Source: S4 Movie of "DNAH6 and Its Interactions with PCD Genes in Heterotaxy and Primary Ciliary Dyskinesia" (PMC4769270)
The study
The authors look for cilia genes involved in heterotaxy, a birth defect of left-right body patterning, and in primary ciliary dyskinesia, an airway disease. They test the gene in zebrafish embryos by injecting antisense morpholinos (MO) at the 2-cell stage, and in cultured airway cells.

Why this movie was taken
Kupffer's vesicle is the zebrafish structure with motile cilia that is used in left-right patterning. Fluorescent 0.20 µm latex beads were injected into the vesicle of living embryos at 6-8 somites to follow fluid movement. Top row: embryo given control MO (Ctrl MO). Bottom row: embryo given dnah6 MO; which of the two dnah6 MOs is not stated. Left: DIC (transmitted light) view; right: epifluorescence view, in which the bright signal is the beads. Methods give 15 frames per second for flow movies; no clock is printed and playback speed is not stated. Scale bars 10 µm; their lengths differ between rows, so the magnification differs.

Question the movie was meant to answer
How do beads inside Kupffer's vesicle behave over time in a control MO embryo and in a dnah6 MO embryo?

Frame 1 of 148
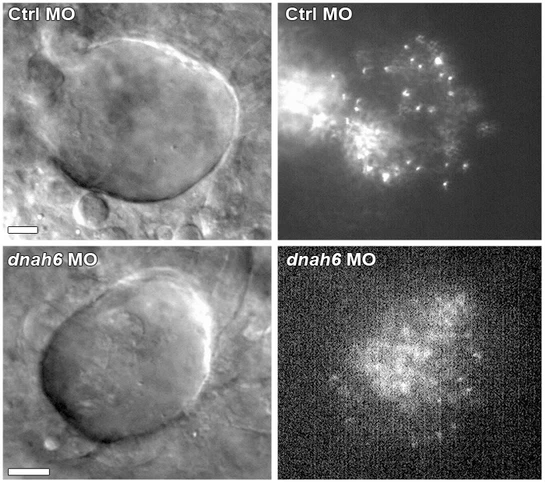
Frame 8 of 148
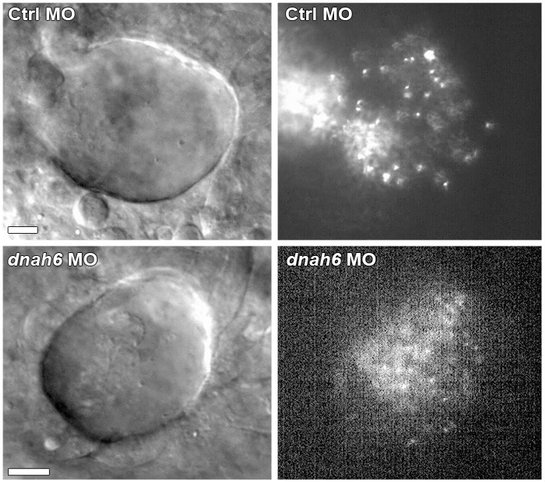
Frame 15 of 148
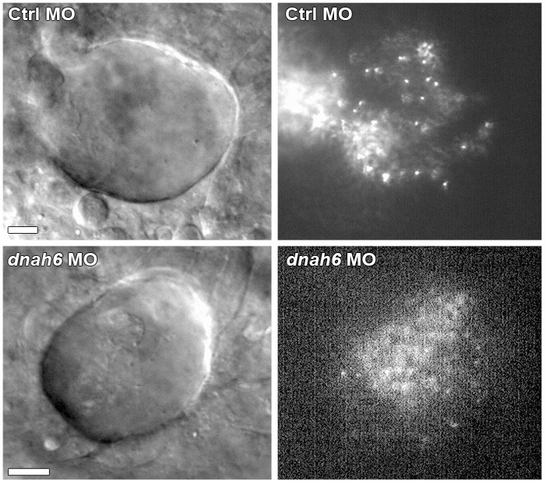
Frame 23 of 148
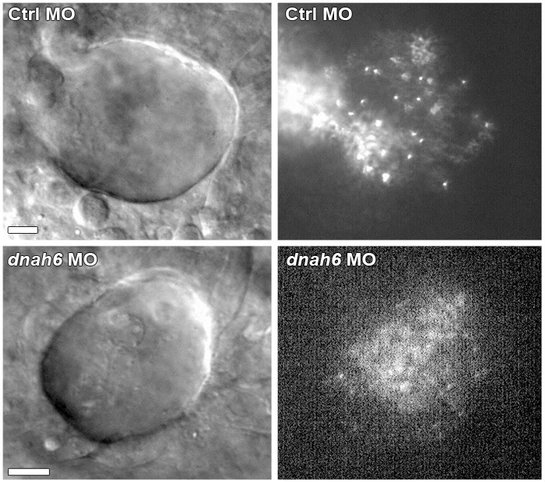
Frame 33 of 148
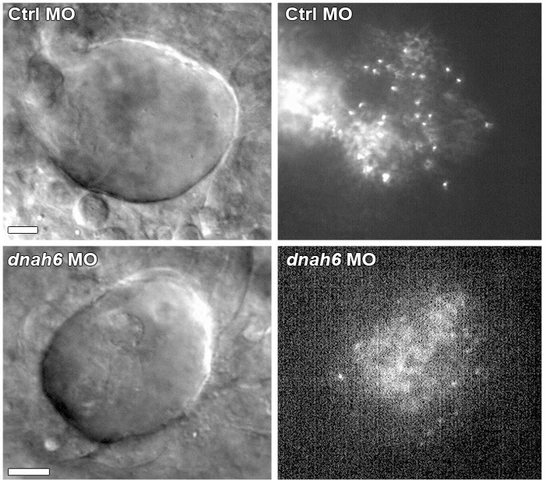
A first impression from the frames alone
One large bead clump may make about half an orbit, leaving and re-entering focus on the way. The notes treat the bright cluster at the upper bend (frames 1-13) and the bright cluster on the lower wall (frames 139-148) as separate. The frames allow one path. The first cluster expands into a large speckled patch (22-59). Similar patches then lie in the upper to mid lumen (76-106). A speckle lower in the lumen contracts (127-137) into a compact bright cluster that joins the lower-wall stream (139-148). The order top, return side, bottom matches the counterclockwise turn. If it is one object, the slow half of the circuit takes most of the movie, about 9 s if playback is real time. Beads cover the side-wall leg in roughly 2 s. The expansion and contraction of the blur would also show that the orbit is tilted in depth. The identity is inferred, because the signal is faint at frames 62-86 and merges with the stuck mass near 110-118.

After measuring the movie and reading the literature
A bead clump's possible but unproven half-orbit
In one normal zebrafish left-right organ, a bright bead clump blurs out of focus at the top and a similarly bright one sharpens at the bottom about nine seconds later (if playback is real time), but it cannot be shown that they are the same clump.

Kupffer's vesicle is a fluid-filled ball in which cilia stir the fluid in a circle. The question is whether a bright bead clump at the upper bend at the start and one on the lower wall at the end are the same object. The decisive test failed: texture tracking crossed the gap between them in 0 of 6 runs. There is one event, in one embryo, and no second flow movie.

Both ends are real. The first clump stays compact to about frame 13, then opens into a speckled patch 18-20 px in radius by frame 40. The late clump is not part of the stuck mass: a patch can be followed from about frame 92, down past the mass, compact by 136-142. Compact fluxes are similar, 16-26k and 20-28k, but a third cluster at frame 61 is as bright.

The join is weak. Between frames 84 and 92 speckle changes, aperture flux doubles, and the light lost from the upper lumen accounts for only about half of what the patch gains. Blur narrows at frame 94 and widens again by 100-106, and a second width measure shows no clear rise and fall. A single bead leaving the same bend at frame 90 ran along the roof instead of turning down. One centroid tracker did join the ends, but so did 62 of 76 arbitrary starts.

In favour of one object, upper-lumen light drops to under a third, no comparable clump is visible there afterwards, and lumen total is steady to frame 110, though it falls about 10% later. The same single bead also widens, so defocus occurs at that bend. Stuck beads do not jump at the handoff, although one brightens slowly over the movie. I put one clump at about 50% and two clumps at about 35%.

If it is one object, it covers 144 degrees by frame 139, about 9 s at 15 frames per second. Beads turn counterclockwise in 65 of 70 tracks; side-wall beads turn about four times faster than return-side beads, from 3 and 30 tracks. Depth, tilt and cause are untested; a tilted embryo would look the same.

The paper reports rotational flow, short 2D tracks and flow scores; I found nothing on depth or clumps. The nearest paper, PMC4980428, models this vortex and says particles moving in and out of the midplane are not seen in experiments. What remains new is one suggestive, unproven case.

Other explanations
(a) Two clumps, the first dispersing or fading in the upper lumen and a second rising from depth near frame 88: about 35%. FOR: 0 of 6 tracking runs join them, flux doubles, speckle changes; another equally bright cluster exists at frame 61. AGAINST: similar end fluxes; first clump not seen elsewhere later; lumen total flat to frame 110, which is weak because a deep clump would already add haze.
(b) A loose swarm that spreads and regroups: about 10%. FOR: light gained at 88-97 comes from right and left as well as from above. AGAINST: a single bead at the bend also widens, half-flux radius 5 to 7-9 px without losing flux, so optical blur occurs there.
(c) Focus drift, illumination change or splice: about 5%. FOR: one stuck bead's peak rises from about 190 (frame 13) to 255 (frame 145), another shifts about 1.5 px over the movie, and the DIC background changes slowly. AGAINST: no jump in stuck beads at frames 82-96 and no splice in frame differences. The late object being part of the stuck mass is excluded by its continuous exit.

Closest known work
Nearest: PMC4980428 (opened), a model of 3D flow in Kupffer's vesicle. Same: counterclockwise vortex with displaced centre, speeds of 5-9 um/s, regional speed differences; untilted cilia would give an inclined vortex with particles moving in and out of the midplane. Differs: it says such motion is not observed in experiments; here there is one unproven candidate without embryo axes.
PMC5544429 (opened): 3D cilia maps and computed flow, mean rotation about the dorsoventral axis, local flow variable between embryos; no bead clump followed through focus in passages read.
PMC5608511 (opened): native-particle tracking, 9.8 +/- 5.4 um/s at 8 somites, faster anterior-left flow.
PMC10361723 (opened): angular velocity by sector; no depth excursion in passages read.
Supatto et al. 2008 seen only as cited in PMC4980428, not opened.
Left as new: at most one suggestive out-of-focus half circuit in one control embryo.

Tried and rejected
Mean-shift tracking joined the ends, but 62 of 76 arbitrary seeds did too, so it is dropped. Block-matching advection: 0 of 6 long runs cross the gap; short ensembles also miss, frame 78 to 98 landing at y61 against y86 expected, and 98 to 78 at y75 against y55; an earlier run from frame 58 reached y65 at frame 97. It works on frames 94-145. Half-flux radius was flat and too contaminated by neighbours to time the blur; the radial profiles I use instead are hand-centred. Stuck beads, lumen total and frame differences argue against a focus jump or splice at the handoff but show slow change over the movie. Median-subtracted DIC shows moving particles but no clear match to the clump. Depth calibration is impossible without a z-stack.

